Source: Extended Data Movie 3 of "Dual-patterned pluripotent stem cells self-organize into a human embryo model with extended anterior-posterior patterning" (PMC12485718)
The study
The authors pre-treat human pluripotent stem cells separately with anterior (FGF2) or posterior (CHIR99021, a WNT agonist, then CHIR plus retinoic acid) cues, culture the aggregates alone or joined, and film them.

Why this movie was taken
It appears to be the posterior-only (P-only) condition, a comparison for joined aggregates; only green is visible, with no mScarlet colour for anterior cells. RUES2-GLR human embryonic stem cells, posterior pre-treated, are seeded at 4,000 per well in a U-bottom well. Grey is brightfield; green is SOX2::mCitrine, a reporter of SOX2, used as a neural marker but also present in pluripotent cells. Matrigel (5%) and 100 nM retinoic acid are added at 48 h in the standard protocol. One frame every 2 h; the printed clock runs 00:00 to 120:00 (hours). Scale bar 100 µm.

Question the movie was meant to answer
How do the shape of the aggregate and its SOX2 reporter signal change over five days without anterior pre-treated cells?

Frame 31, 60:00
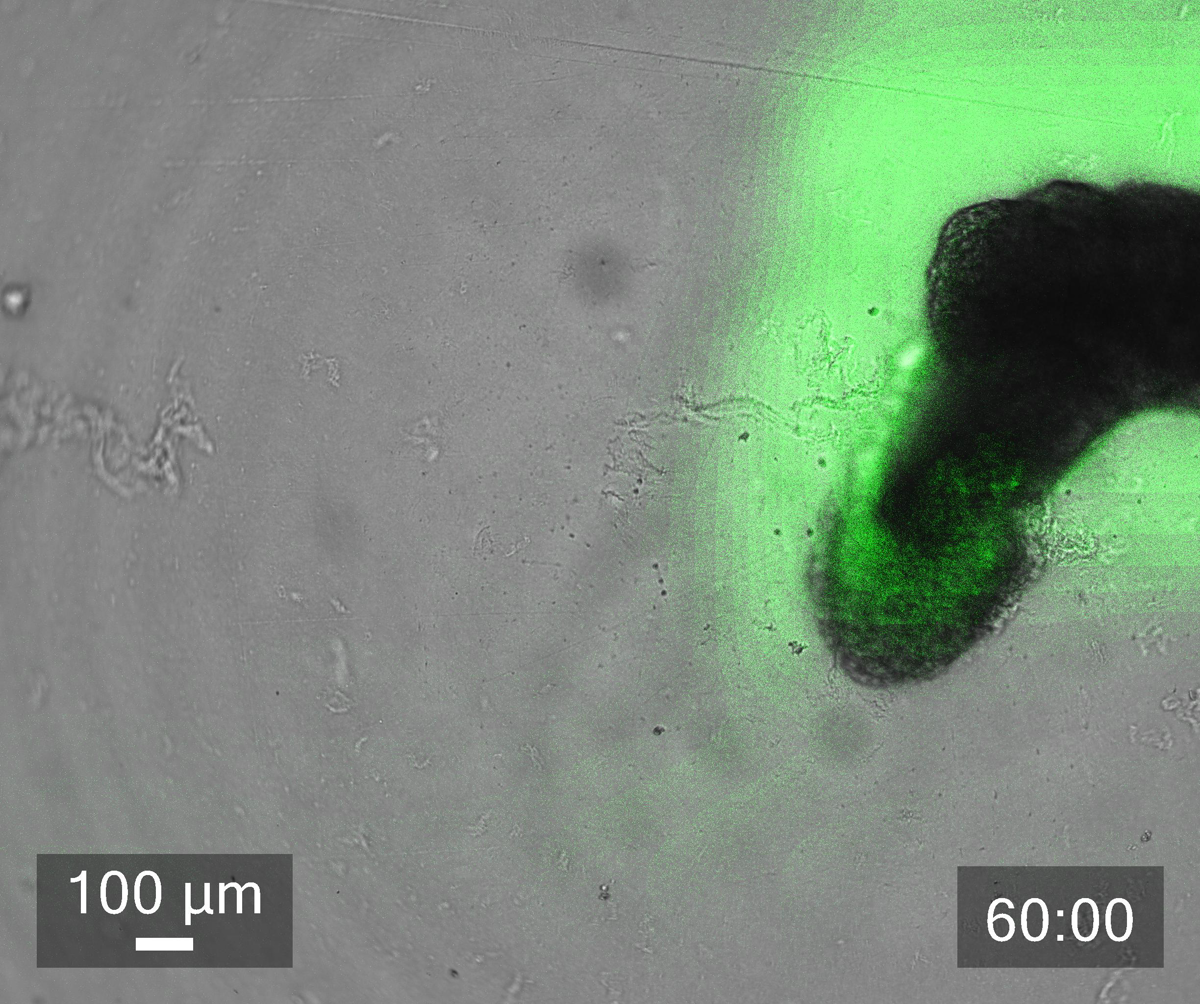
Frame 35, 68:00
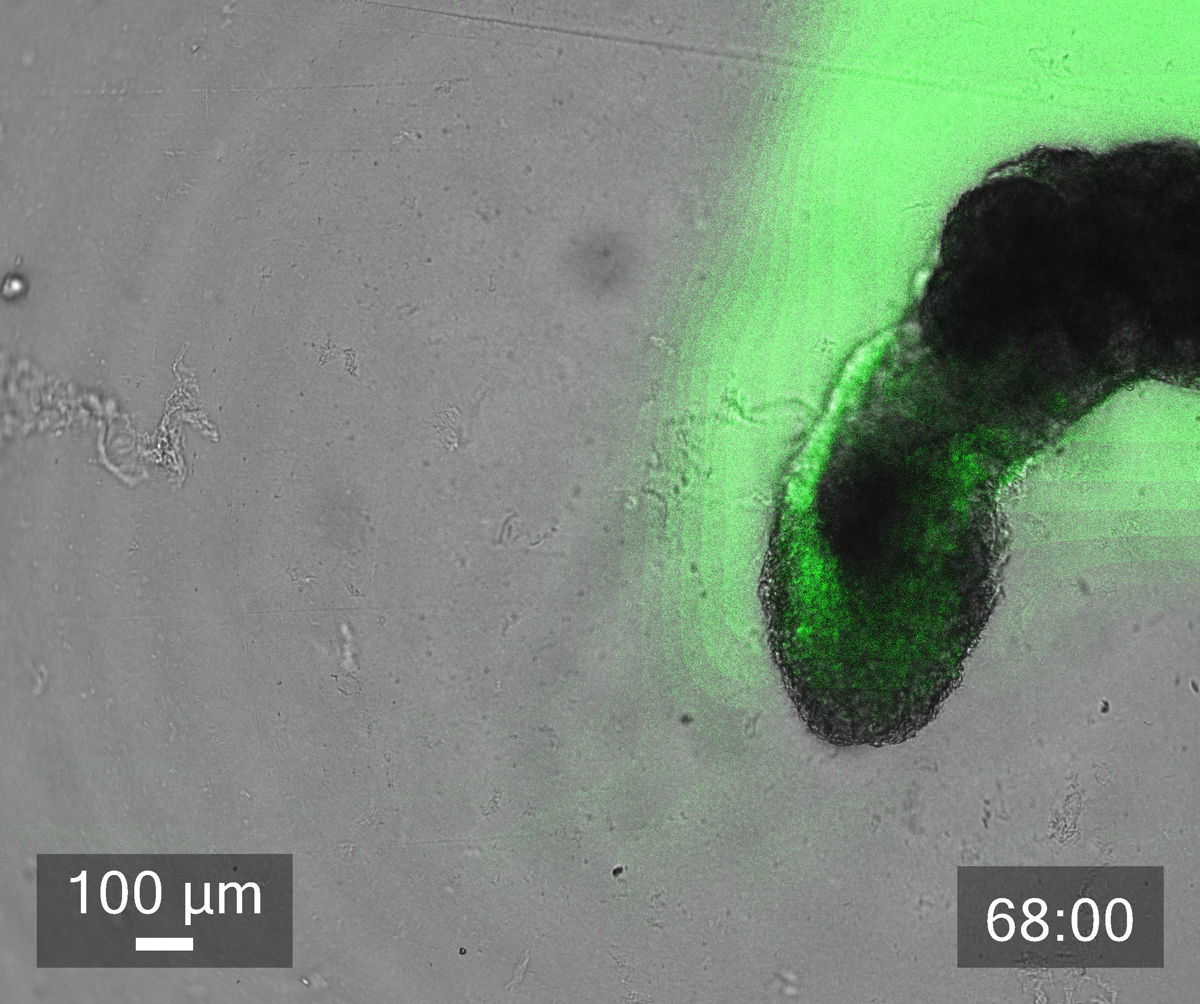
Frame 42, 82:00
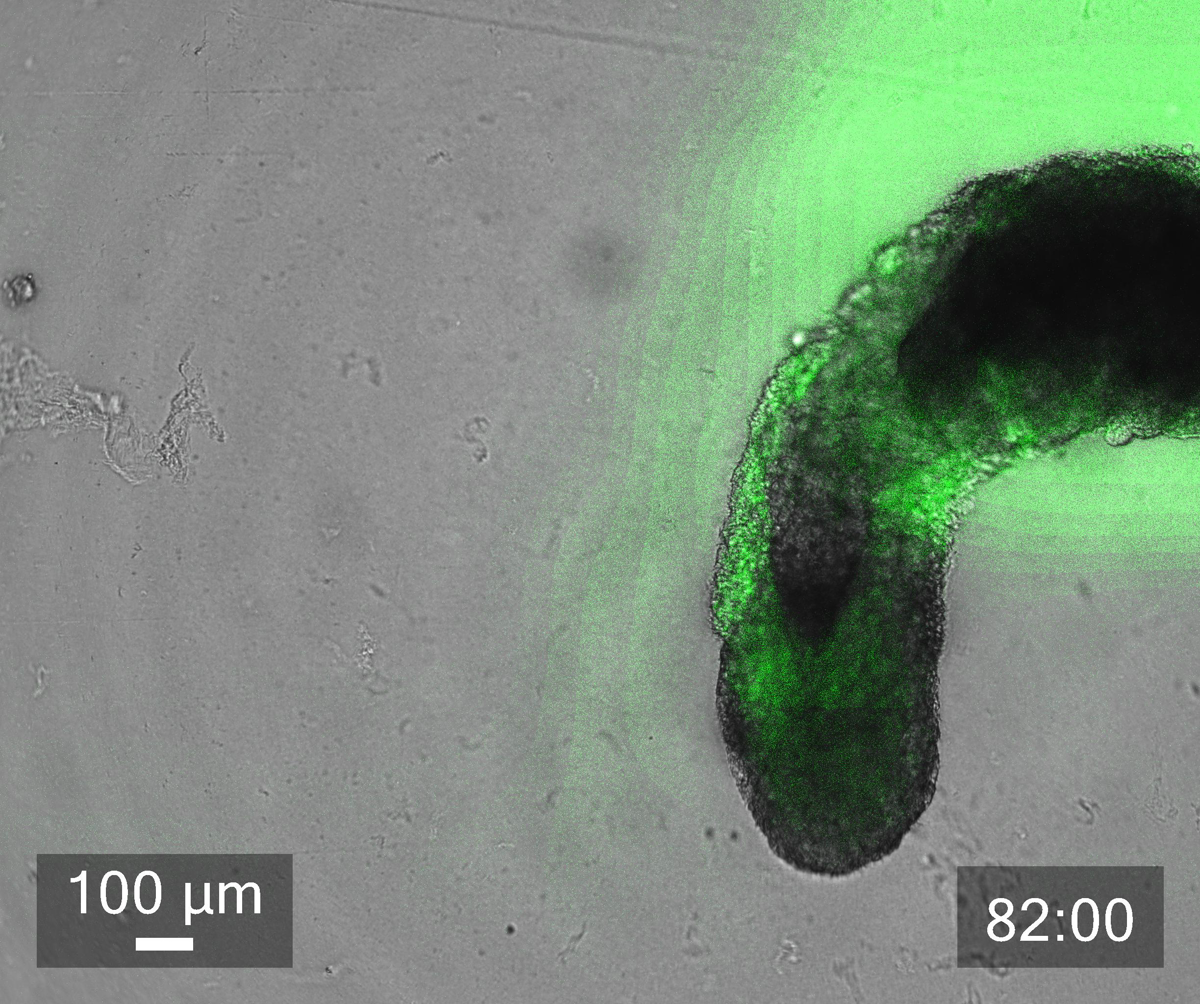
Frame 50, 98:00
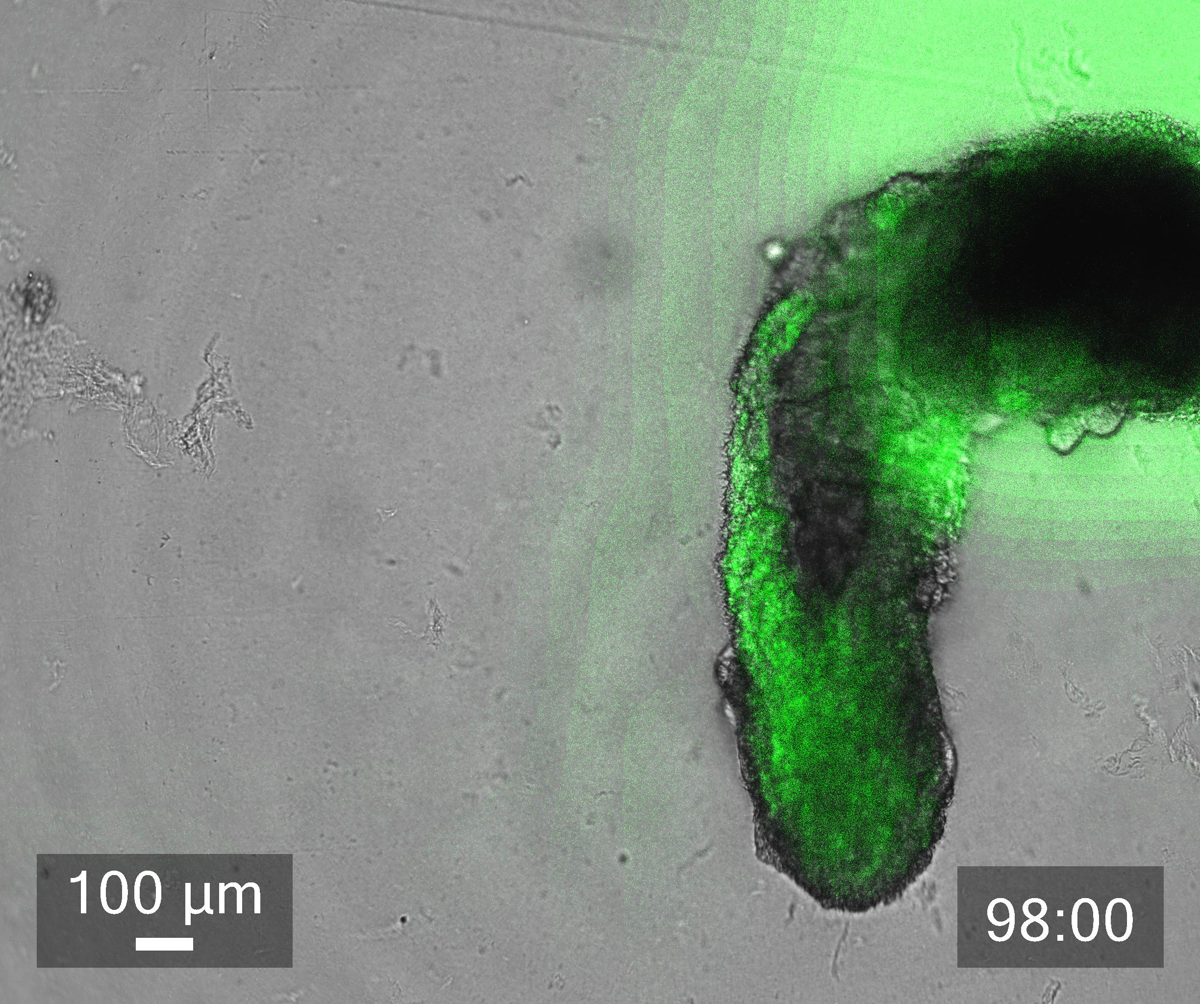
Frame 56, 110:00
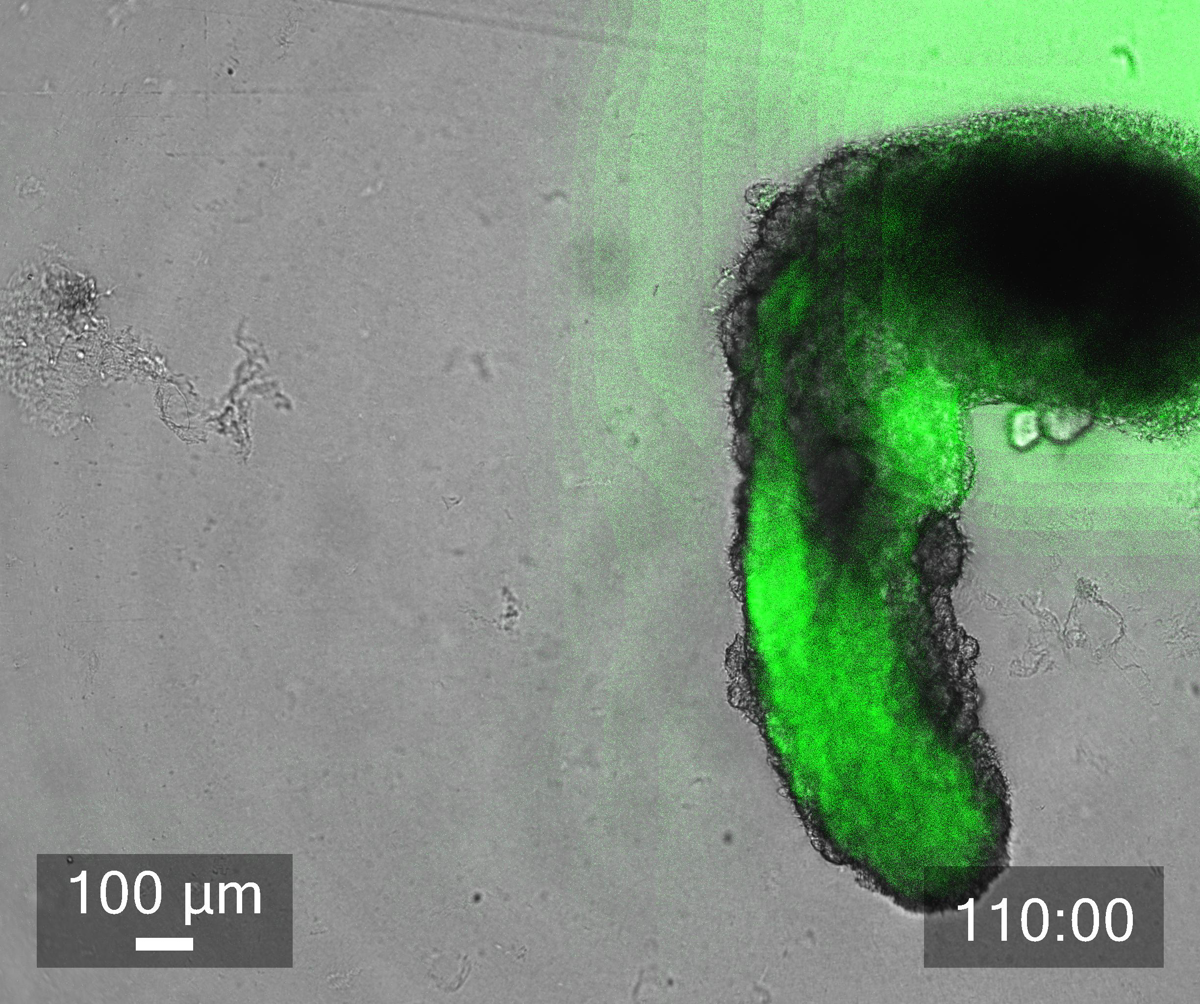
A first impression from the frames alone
Two SOX2 arms straddle a reporter-poor wedge that draws back and disappears. Frames: a dense knot is left in the limb as its neck clears (60:00-68:00), becomes a wedge pointing toward the tip (about 82:00), then pales, draws back toward the body and is lost as a discrete mass by 120:00. SOX2::mCitrine lies on both sides, in the outer strip and the inner-bend patch, and joins beyond the wedge tip, giving a Y-like layout. Inference: the wedge may be a mesodermal or axial population enclosed by neural or progenitor tissue, a folded epithelium, or trapped dying cells being cleared. Its ordered shape and the persistent flanking signal make simple debris less attractive. A rotating dense body could mimic the change in projection.

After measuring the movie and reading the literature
Forked SOX2 domain around a reporter-poor core
In one trunk-like human stem cell aggregate, two strips glowing for the neural marker SOX2 flank a non-glowing wedge that is carried toward the body and then covered or filled by green signal; it is probably future-muscle-and-spine tissue between the arms of a forked neural domain, a fork also visible in the paper's own figures.

No marker stain or 3D view exists for this aggregate, so what follows separates what is seen in one specimen from what is inferred.

A posterior-only aggregate should make trunk: SOX2-positive neural tissue and SOX2-low somites. Here a patch at the floor of the green channel is present in 27 of 27 frames from 62 to 114 h, with brighter tissue on the outer side, at the inner bend and beyond its tip. A V-shaped, later teardrop-shaped, brightfield border matches it. The wedge and its flanking arms are therefore real, although stepped background subtraction helps draw the lower edge of the inner-bend patch and makes the outer strip uncertain before about 74 h.

Two parts of the first reading change. It is optically dense only early: by 90 h it is no darker than SOX2-positive tissue nearby (42 against 38), so the late dark wedge is missing green. And 'draws back and disappears' is mostly movement and filling. The lower edge shifts 139 px (about 245 um) from 84 to 116 h when measured relative to distal brightness, but brightfield texture inside the wedge shifts 100 px the same way and the neck 117 px. This went against my first conclusion, which I withdraw. At the end, green on the wedge axis rises from 0 to 52 while distal signal rises about six-fold, and outlined bodies remain in brightfield. Loss of the tissue is not shown.

The likeliest identity is a block of presomitic or somitic mesoderm between arms of a forked neural or progenitor domain (about 0.55, inferred). These aggregates are rich in both tissues. Against it, the wedge, about 220 um across at 82 h, exceeds the paper's 90 um somites, and RA gastruloids normally have neural tissue inside and mesoderm outside. A curved SOX2 tube seen in projection is the main rival (0.27). Dying cells fit poorly but have no direct test.

Neither of the two other movies can replicate it. The single other live P-only specimen, in Fig. 1b, shows two green prongs around dark tissue at 96 and 120 h, unremarked in the caption. Extended Data Fig. 10 shows similar forks in Y-27632-treated joined aggregates, where the text reports branches in 8 of 10. The nearest paper opened, PMC12717004, reports branched posterior neural tubes and cysts merging into one tract.

This is a real but ordinary feature. Only the time course in one aggregate is left as new; staining for SOX2, TBX6 and MEOX1 with 3D imaging at 82-120 h would settle identity and closure.

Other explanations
1. Projection: one curved or helical SOX2 tube plus a separate SOX2 patch, so the Y is a 2D overlay (about 0.27 as the whole explanation; rotation may also explain the late filling). For: single widefield view, strong bulk motion, oblique green bands across the neck at 114-120 h. Against: arms last about 30-40 h with a matching brightfield border. 
2. Another SOX2-low tissue, such as intermediate or cardiac mesoderm or endoderm (about 0.08). For: RA gastruloids contain them. No marker to decide. 
3. Trapped dying cells being cleared (about 0.05). For: early darkness and paling. Against: ordered border, growth to about 90 h, texture still trackable to 120 h. No death marker. 
4. Thick, light-blocking overlap of uniformly SOX2+ tissue (under 0.05). For: dark at 60-74 h. Against: by 90 h no darker than SOX2+ distal tissue but still at green floor. 
5. Background processing as cause of the wedge (under 0.03): borders are curved and move with tissue. It does affect the patch edge and early strip.

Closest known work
Nearest: PMC12717004 (opened), human trunk-like structures, partly in the same RUES2-GLR line: multiple or branched neural tubes, particularly at the posterior pole, and epithelial cysts that progressively merge into one tract. Same: branched posterior neural tissue, later joining. Differs: other protocol, ZO-1 imaging, no SOX2-low wedge followed in the passages read. 
PMC11469962 (opened), RA gastruloids: SOX2-mCit+ neural tube flanked by somites. Differs: mesoderm outside, neural inside. 
PMC12485718 (source, opened): P-only fork in Fig. 1b, branched tubes in Ext. Data Fig. 10. 
PMC11620743: only the abstract opening in search, secondary neural tube splitting in human embryos; not opened. 
Left as new: only the time course of one reporter-poor wedge in one P-only aggregate.

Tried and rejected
My earlier claim that limb movement does not explain the retreat is withdrawn: wedge texture moves 100 px and neck 117 px toward the body, against an edge shift of 139 px. Fixed-threshold retreat (189 px) is inflated by distal brightening. 'Somite-sized' is withdrawn: the wedge is larger than one somite. Density as cause of the late dark wedge: rejected. Processing as cause of the wedge: rejected, but it shapes the patch's lower edge. The AP movie as replicate: rejected, core lacks the reporter. Limits: texture tracking in an overlapping widefield view can mix layers; the outline leaked at 86-94 h and followed a wrong object at 118-120 h; the first scale-bar attempt found the text and was replaced by a check.

